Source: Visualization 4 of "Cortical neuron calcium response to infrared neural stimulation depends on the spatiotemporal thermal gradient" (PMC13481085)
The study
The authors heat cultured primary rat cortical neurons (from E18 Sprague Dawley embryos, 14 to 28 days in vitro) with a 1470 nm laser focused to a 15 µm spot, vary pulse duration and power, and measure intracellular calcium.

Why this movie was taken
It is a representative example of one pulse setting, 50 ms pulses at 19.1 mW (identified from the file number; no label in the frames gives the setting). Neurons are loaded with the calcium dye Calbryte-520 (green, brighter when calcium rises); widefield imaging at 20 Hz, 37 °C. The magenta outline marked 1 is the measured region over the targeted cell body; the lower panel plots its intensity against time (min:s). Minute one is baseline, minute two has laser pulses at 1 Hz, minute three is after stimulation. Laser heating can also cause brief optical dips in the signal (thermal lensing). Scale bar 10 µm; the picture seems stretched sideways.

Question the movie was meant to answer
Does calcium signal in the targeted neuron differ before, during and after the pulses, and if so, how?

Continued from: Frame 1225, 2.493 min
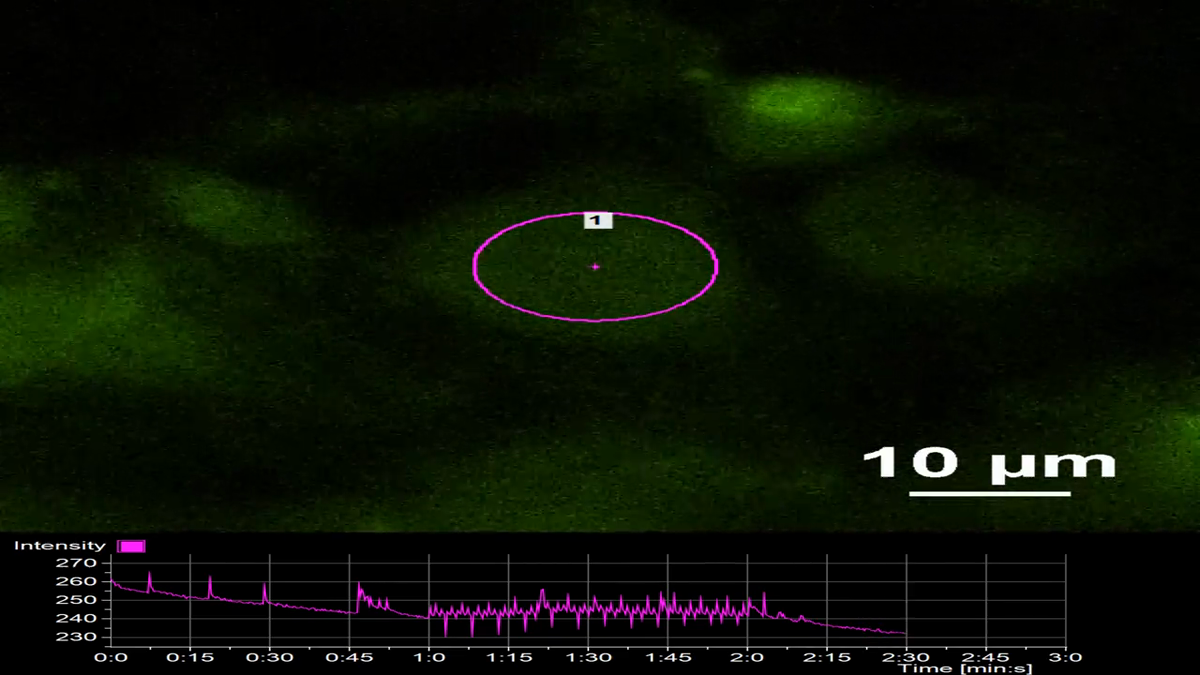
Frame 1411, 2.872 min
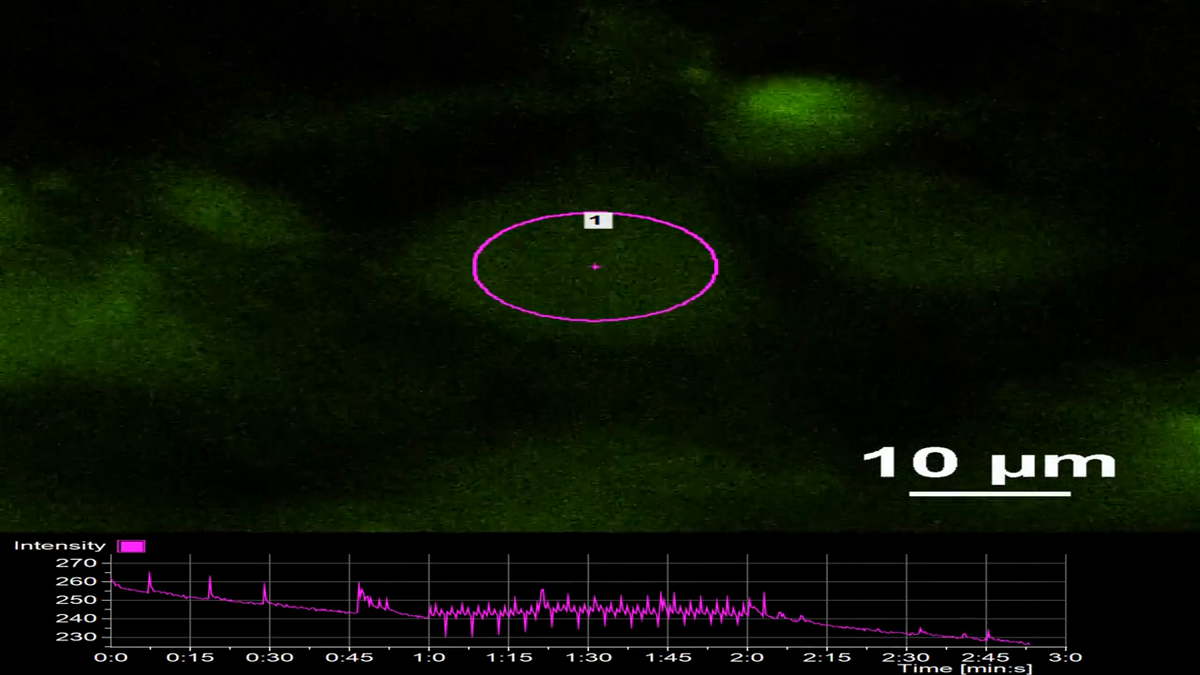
The targeted neuron has ended its long silence with small calcium rises, so the heating left no lasting block. Near 2:33 its Calbryte-520 signal ticks up from about 231 to 235, a fainter bump appears near 2:41, and near 2:45 it jumps from about 228 to 234, each clearing within a second or so. The pause after the 2:10 event lasted over 20 s.

The large neighbouring soma brightens with the target at about 2:33 and 2:45, and faintly near 2:41, so these are still shared network bursts. The target's rises, about 1 to 2.5%, stay below the 4 to 7% of the baseline, though the sparse trace may miss brief peaks. The neighbour's rises are smaller too, and it sits outside the heated spot, so damage or fatigue limited to the target is a poor explanation. Tired synapses or phototoxicity across the network could mean fewer spikes per burst, and bleached dye shrinks each step, though the total signal has fallen too little to make this an obvious full explanation.

Between events the signal sinks to about 226 or 227, at roughly the late-baseline slope, which favours continued bleaching over falling resting calcium.

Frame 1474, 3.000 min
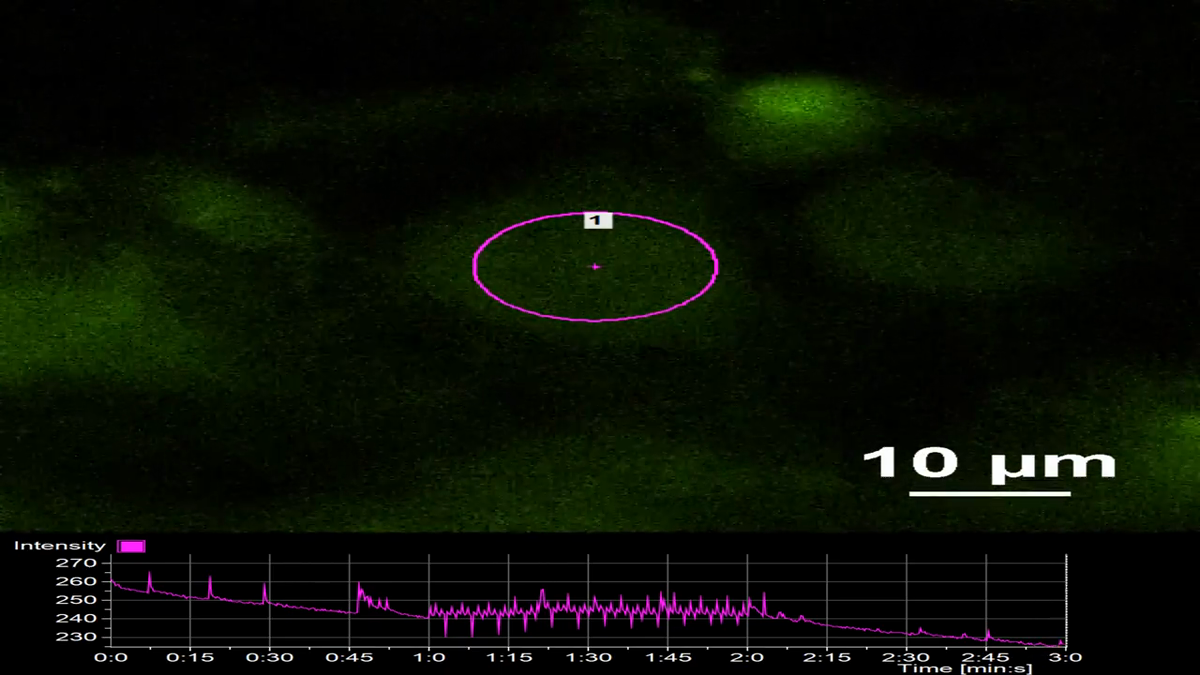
The targeted neuron stays mostly quiet to the end, with one last small calcium-like rise near 2:59. Its Calbryte-520 signal slides to about 225, then ticks up to about 228, roughly 1%, so at most a weak volley. The bump sits at the plot's lower edge and its decay is barely recorded. It follows the 2:45 event by about 14 s, within the baseline gaps of 10 to 18 s. The large neighbouring soma and the blurred cell below lighten faintly with it, so the network is still bursting together, but weakly.

The burst at 2:03 was still full-sized in the trace, so bleaching since then is unlikely to explain the shrinkage alone. Fewer spikes per burst across the network is a plausible cause; fatigue and phototoxicity cannot be separated without an unheated control, and a delayed heat effect would have to reach unheated cells too.

Overall, calcium signalling did differ: sparse shared bursts before; local pulse-locked rises during, with network bursts continuing on a held-up level; and shared but weaker bursts after. Optical heating effects may contribute to the pulse-locked part, and one field cannot establish a lasting change.

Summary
Cultured cortical neurons keep cytosolic calcium low. When synaptic drive makes them fire, voltage-gated channels admit calcium, which buffers, pumps and exchangers then remove. In the baseline minute, the targeted neuron probably fired brief spontaneous bursts near 0:07, 0:19 and 0:29. Each raised Calbryte-520 signal by 4 to 5% and mostly cleared within about a second. A larger burst near 0:47 (about 7%) reverberated for several seconds. Neighbouring somata flashed with these bursts, so they belong to the network; out-of-focus neurites probably add light.

From 1:00 to 2:00, small rises of about 2 to 3% came roughly once a second in the target, strongest in the middle of its soma and almost absent from the large neighbour. Network bursts continued on top, near 1:20 to 1:21, 1:24 to 1:25 and 1:44, with a weak one near 1:31. Sharp drops about 5 s apart dimmed all cells and are probably optical. Another shared burst came as the pulses ended at 2:00, then one near 2:03 and smaller ones near 2:06, 2:10, 2:33, 2:41, 2:45 and 2:59, while signal slid to about 225, largely through dye bleaching.

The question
Yes, the signal differs between the three periods, but the movie answers the "how" only partly. Before the pulses (0.697 min, and the trace to 1:00) there are sparse network bursts on a falling baseline. During them (1.253 and 1.723 min) the target adds small local rises at the pulse rate, while network bursting continues at roughly its earlier rate. Afterwards (3.000 min) the pulse-rate rises are gone and the decline has resumed; shared bursts persist and are no rarer, but after 2:03 they are smaller.

The timing and place tie the once-a-second rises to the laser. They fade over about 0.4 s, whereas a small heated volume has been seen to cool with a time constant near 50 ms [PMC9393153], which favours calcium over lensing. It does not prove that all of the rise is calcium, because heat can alter both dye and light path. The pulses cannot be shown to trigger the network bursts.

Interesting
1. The signal level stops sinking during the pulses, but so does that of the large neighbour and other cells away from the heated spot. A standing calcium load in the target alone does not explain this; network-wide calcium or a field-wide optical offset might. The shared plateau is fairly clear, its cause is not. Test with a calcium-insensitive dye, synaptic blockers and pulses aimed at cell-free areas.

2. Bursts shrink to about 1 to 2.5% late in the movie, in the neighbour as well as the target. Network fatigue, phototoxicity or bleaching fits better than damage limited to the heated cell. Confidence is moderate, since the sparse trace can miss peaks. Test with sham recordings of equal illumination, longer follow-up and electrical recording.

3. The target shows two calcium patterns at once: a pulse response centred in its soma, and bursts that also fill its rim, nearby processes and neighbours. The first may be subthreshold entry or store release, the second synaptic spiking. Confidence in the two patterns is fairly high, in their sources low. Test by blocking synapses, sodium channels, calcium channels and stores in turn.

